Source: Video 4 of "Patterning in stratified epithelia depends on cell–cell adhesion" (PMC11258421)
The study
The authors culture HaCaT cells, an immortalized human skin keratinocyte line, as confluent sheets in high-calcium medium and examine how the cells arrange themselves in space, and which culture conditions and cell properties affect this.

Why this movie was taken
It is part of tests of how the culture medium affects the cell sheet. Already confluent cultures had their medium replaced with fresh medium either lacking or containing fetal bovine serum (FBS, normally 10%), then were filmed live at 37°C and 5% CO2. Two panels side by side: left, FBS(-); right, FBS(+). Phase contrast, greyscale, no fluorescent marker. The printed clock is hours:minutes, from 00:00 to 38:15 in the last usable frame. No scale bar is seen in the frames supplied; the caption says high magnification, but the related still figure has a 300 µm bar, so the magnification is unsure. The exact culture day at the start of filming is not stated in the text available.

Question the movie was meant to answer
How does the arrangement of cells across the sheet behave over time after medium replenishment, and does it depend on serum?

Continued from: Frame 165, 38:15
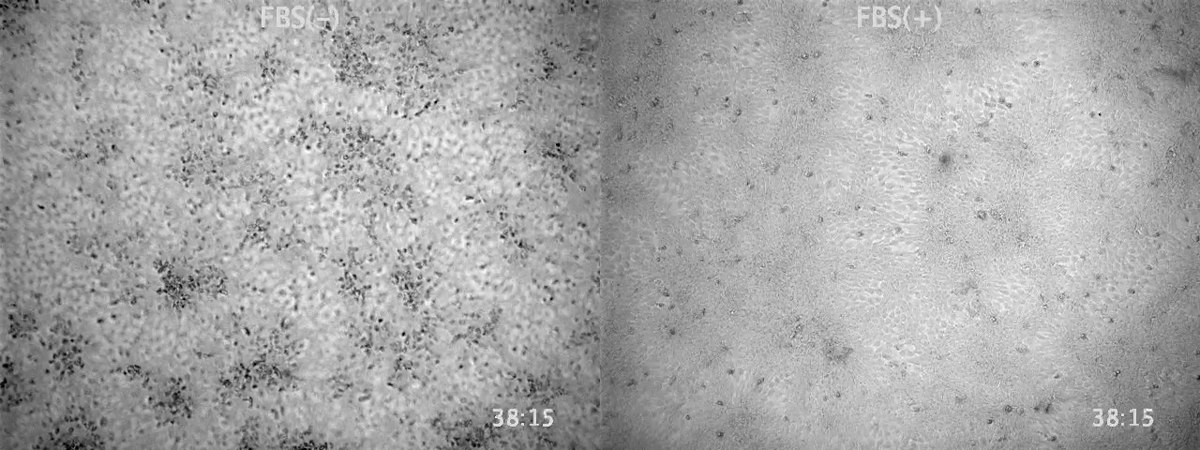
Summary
HaCaT keratinocytes in high calcium form a cohesive sheet whose local density probably reflects adhesion, contractility, motility, crowding and cell loss.

Without serum, islands of broad cells and denser regions are present at 00:00 and keep their places to 38:15. The cells shift by less than a tenth of a cell width in any five hours. From about 16:15 the view is dominated by dark bodies clustered over the dense sites. Those bodies are probably stacked, shed or dying cells, made more visible by drifting focus.

With serum, the crowded patches of 00:00 spread outward, perhaps within the first hour and clearly by 04:30 to 09:30, until a nearly even cobblestone covers the field at 09:30 to 14:15. Cells move most between 04:30 and 18:45, up to about one cell width in five hours. Compact patches return from 15:00, broad-cell patches by 18:45, and a mosaic is plain from 24:00 to 38:15, largely at the original sites, as movement dies away. Round cells accumulate from about 03:30 to 12:00, often stay round for many hours, and change into lobed, shrunken or compact bodies one by one from about 14:45, without visible gaps.

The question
The movie answers much of it. Without serum, the uneven arrangement simply persists. With serum, cells flow out of crowded patches for about nine hours, the sheet evens out, and the pattern re-forms from about 15:00 with dense and sparse areas mostly where they began. Fresh medium alone is therefore not enough to disperse this sheet; serum appears to do so temporarily. A second movie of the study, filmed after medium replenishment, shows the same dispersal and return; there, inward movement is clear only after 19:00. Why the effect ends is not shown: serum factors may be used up or cells may stop responding. In other work, serum given to deprived HaCaT sheets triggers a passing burst of collective movement that needs EGF receptor signalling (PMC6131553), and it amplifies contractile sites already present (PMC9371707). The comparison stays limited because the sheets start differently, focus and compression vary, density is inferred from texture and movement, and there is one field per condition here.

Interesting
First, with serum the mosaic returns largely to its first sites after an even phase. Something must keep the positions: residual density, matrix laid down by the cells, or contractile sites that survive dispersal. Confidence is fairly high for the return and low for the cause. Nuclear tracking from before the medium change, traction microscopy, and inhibition of EGF receptor or Rho-kinase could separate these. A second dose of serum at 24 hours would test whether exhausted serum allows the return.

Second, serum-fed round cells collapse at different times while neighbours stay round, without visible gaps. Extruded cells may die slowly while still attached, as the sheet stays sealed. Confidence is moderate for death and low for extrusion before death; a few close pairs leave room for late cleavage. Live caspase, histone and membrane reporters, with a dextran barrier assay, would test the order and the sealing.

Third, dark bodies collect over persistent dense sites without serum. Crowding may drive stacking or extrusion there, as it does extrusion in other epithelia (PMC4337653). I am fairly sure of the clustering, but not of its cause. Confocal stacks with nuclear, involucrin and cleaved-caspase-3 labels would separate stratification from death.

